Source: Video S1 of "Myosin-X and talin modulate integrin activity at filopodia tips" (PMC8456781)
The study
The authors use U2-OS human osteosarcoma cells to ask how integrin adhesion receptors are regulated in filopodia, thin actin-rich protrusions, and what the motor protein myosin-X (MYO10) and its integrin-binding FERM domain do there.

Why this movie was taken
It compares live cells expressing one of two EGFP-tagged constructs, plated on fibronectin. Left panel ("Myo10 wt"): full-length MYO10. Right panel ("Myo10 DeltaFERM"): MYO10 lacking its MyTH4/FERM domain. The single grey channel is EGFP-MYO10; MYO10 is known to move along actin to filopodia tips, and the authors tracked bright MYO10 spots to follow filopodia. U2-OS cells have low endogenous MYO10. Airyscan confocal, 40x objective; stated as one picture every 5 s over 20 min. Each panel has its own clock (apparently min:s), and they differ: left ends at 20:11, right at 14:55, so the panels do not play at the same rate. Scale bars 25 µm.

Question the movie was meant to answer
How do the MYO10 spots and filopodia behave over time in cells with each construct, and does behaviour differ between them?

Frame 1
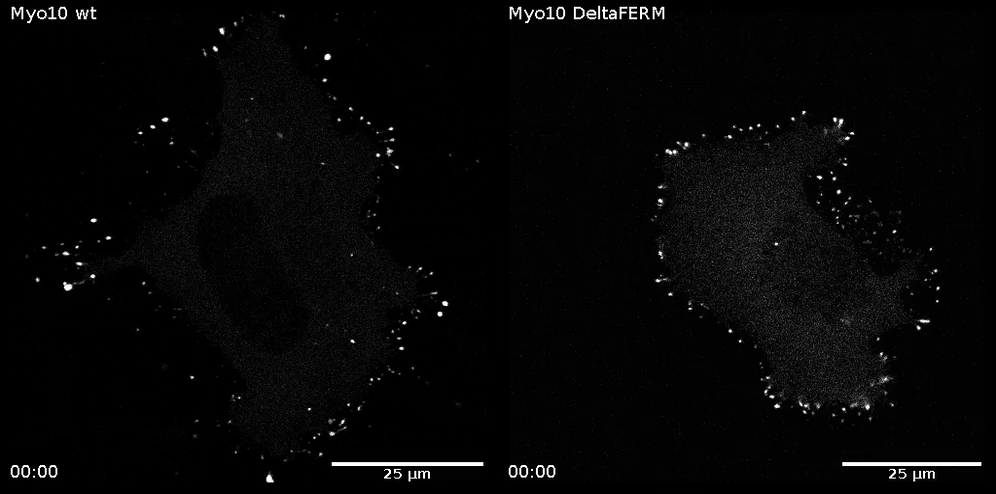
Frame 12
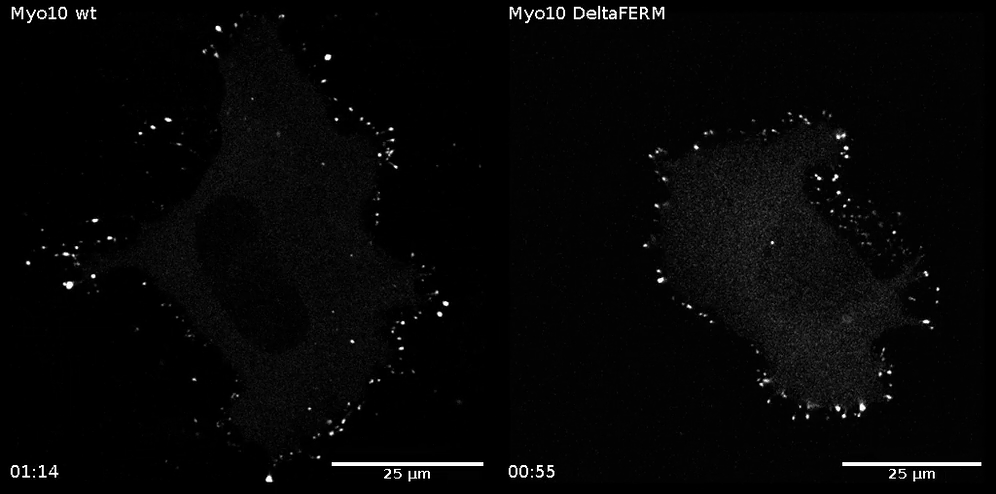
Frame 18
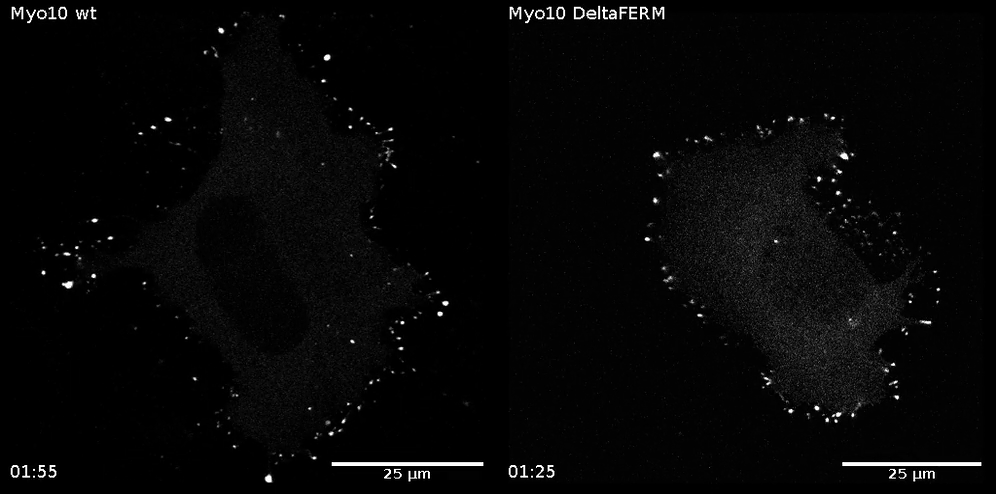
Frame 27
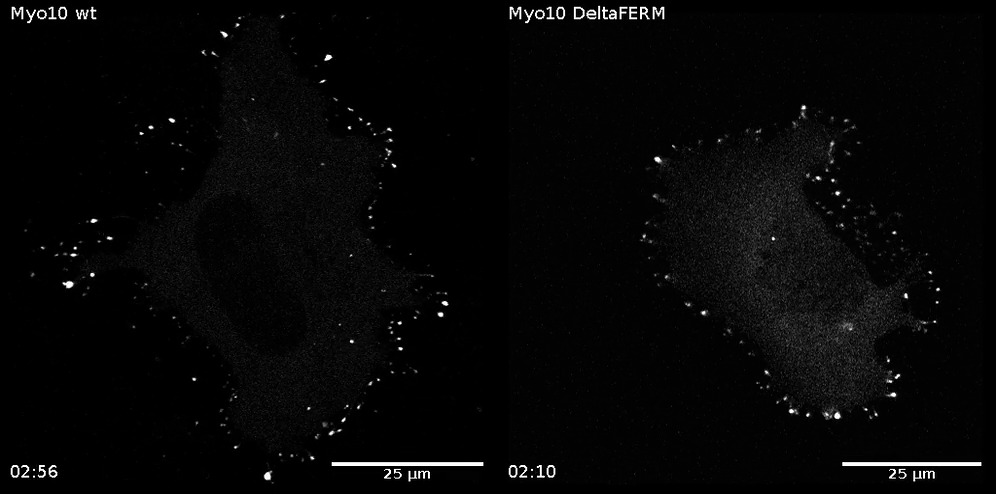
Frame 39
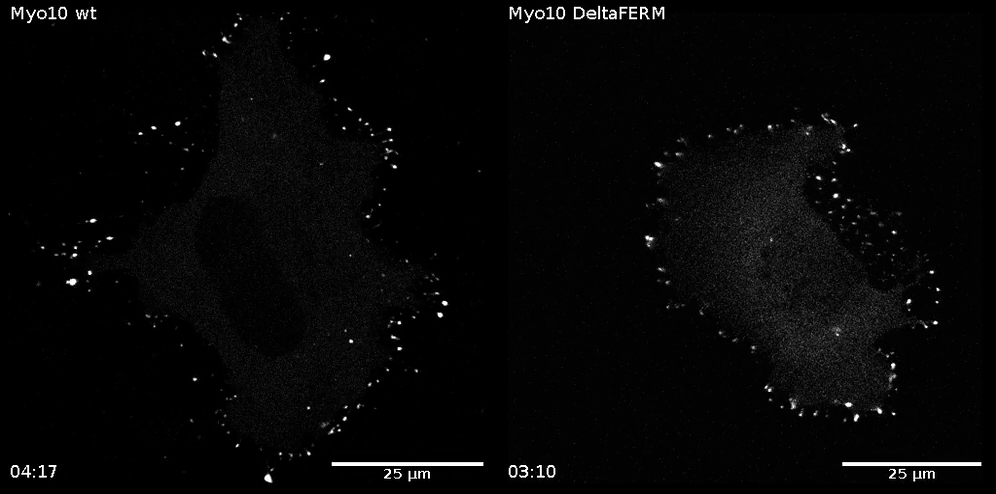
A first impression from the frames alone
Two DeltaFERM MYO10 populations in one cell: fast-turnover marginal foci and long-lived spots in the bay and beyond the arm, without the integrin-binding domain. Seen: spots beyond the arm stay near their starting places as the arm draws back, and many bay spots persist, while foci on the rest of the margin spread, fade and re-form within about a minute. My earlier measurement gave about 56% of sites still occupied after a minute in the bay and beyond the arm, against about 14% elsewhere. Faint thin lines at the arm around frames 62-67 look like retraction-fibre shafts. Inference: MyTH4/FERM may not be needed to keep MYO10 at ends already anchored by another link or by earlier integrin adhesion, but may matter for making new anchored tips at an active edge. That would separate initiation from maintenance of anchorage. Alternatives are MYO10-containing remnants no longer joined to the cell, or simply a quieter edge in the bay.

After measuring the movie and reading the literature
Truncated myosin-X: one patch of fixed spots
In one cell whose myosin-X lacks its integrin-binding part, spots along most of the edge move or vanish within a minute or two, while a patch of spots standing off one side of the cell stays in place for many minutes; published work had already shown that filopodia made by such truncated myosin-X can be long-lived.

One truncated myosin-X cell was available, and no second movie, so this is a case of one. No marker of actin, membrane, myosin II or integrin was imaged; cause is untested.

Seen: the cell carries a patch of spots, in the bay and beyond the arm, that behaves differently from the rest of the margin. After one minute 55% of bay places and 37% beyond the arm are still occupied, against 11% elsewhere, where chance is 6-9%; the contrast repeats in three time windows. Of 25 tracks longer than three minutes, 22 lie in the patch. Brightness does not explain it. The full-length cell gives 60-68% all round.

The difference is narrower than first stated. Tracks under one minute are equally common (68% and 66%). Allowing 1 um of movement, the margin rises to 43% against 68% in the bay, with chance 20-26%, so margin spots largely wander. Bay spots at the body edge are short-lived too (20%), whereas those more than 5 um out reach 87%. And the patch has fewer three-minute tracks than the full-length cell, 8.5% against 19.9%.

Two simple causes failed. Two other indentations of the same cell score 9% and 14%, and within the bay persistence falls as the edge becomes more concave. Retracting margin elsewhere scores 5%. A quieter edge narrows the gap, 46% against 20%, without closing it. Distance cannot be matched beyond 3 um, because the margin has almost no spots there.

Thin threads link spots in time averages and appear as the arm retracts, so anchored fibres are my best reading, at about 60%. Shed remnants remain possible at about 25%: the two spots beyond the arm lack a consistent thread, and 4 of 7 followed sites kept signal after the body advanced over them. The proposed split between making and keeping anchored tips is untested; one new site built up, and it wanders.

The source paper shows this very cell, enlarges its lower margin, and pools lifetimes, retaining a three-minute class and about a fifth of tips with active beta1 integrin. Alieva and colleagues already showed that myosin IIA prolongs the life of FERM-less myosin-X filopodia and that the FERM-integrin link is not critical. What is left is where the long-lived spots sit, in one cell. Sorting the authors' existing tracks by position would test it.

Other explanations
1) Detached remnants on the glass: about 25% overall, perhaps even odds for the two spots beyond the arm. For: those two show no consistent thread; many sites decline; when the body later advanced over 9 sites, 8 still had signal just after and 4 of the 7 that could be followed kept it, as a substrate-fixed particle might (focus drift makes this inconclusive). Against: some sites brighten or flicker independently (rho +0.67 to +0.76 at four sites), though those four move more; threads join sites; static sites lie within 10.5 um of the body at threshold >=5.
2) Quieter edge: about 7%. At edge displacement below 0.2 um/min bay 0.46, rest 0.20, WT 0.65; the gap shrinks but remains. Matching is imperfect because rest spots sit on the mask edge.
3) Spots simply further from the body: rest spots 1-3 um out are still 0.07-0.10, so distance alone fails, but the rest has almost none beyond 3 um (n=24), so 3-10 um cannot be matched.
4) Ventral or focal-plane structures under an unseen lamella: about 8%, needs a membrane label.
5) Crowding: chance is 0.06-0.09 at 0.5 um; rejected.

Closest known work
PMC6689027 (Alieva 2019, opened), nearest: in Cos-7, 45 of 54 myosin-X filopodia with myosin IIA at the base lasted >240 s, against 4 without it; myosin IIA also lengthens DeltaFERM filopodia, and the authors conclude the integrin-FERM link is not critical. Same: coexisting long- and short-lived myosin-X filopodia, and long life without FERM. Differs: myosin IIA co-expressed for the DeltaFERM effect, different cell line, no spatial patch in the passages read.
PMC10790087 (opened): tail-less HMM in Cos-7 leaves 7% filopodia lasting a 10-min movie, 22% for full length; no location.
PMC12121739 (opened): Myo10 at mitotic retraction-fibre tips, adhesion role FERM-dependent; not interphase DeltaF.
PMC10022686 (opened): same construct, RAPH1 lost from tips; no regional lifetime found.
PMC10920918 (opened): retraction fibres on alphaVbeta5 without focal adhesion proteins; no MYO10 in passages read.
PMC11527427 (opened): Myo10 counts in U2OS; nothing on DeltaFERM persistence in passages read.
PMC4167701, PMC5674152: abstracts only.
Left as new: the spatial clustering of the persistent DeltaF spots, in one cell.

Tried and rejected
Concave-edge explanation (my earlier preferred wording): rejected by checks. 'Nearly full-length stability': withdrawn, 8.5% vs 19.9% tracks >3 min. 'A few new anchored sites': withdrawn, one clear case that wanders. 'Most covered sites faded later': wrong, 4 of 7 kept signal. First static-site count, 26 vs 0, excluded sites inside the mask; replaced by a check. The 120 s 'newly formed' count (32 rest, 7 bay/arm) counts reoccupied margin places and was not used as evidence of new anchored tips; taken at face value it goes against bay-only persistence. First mask lost the dim lamella; replaced.

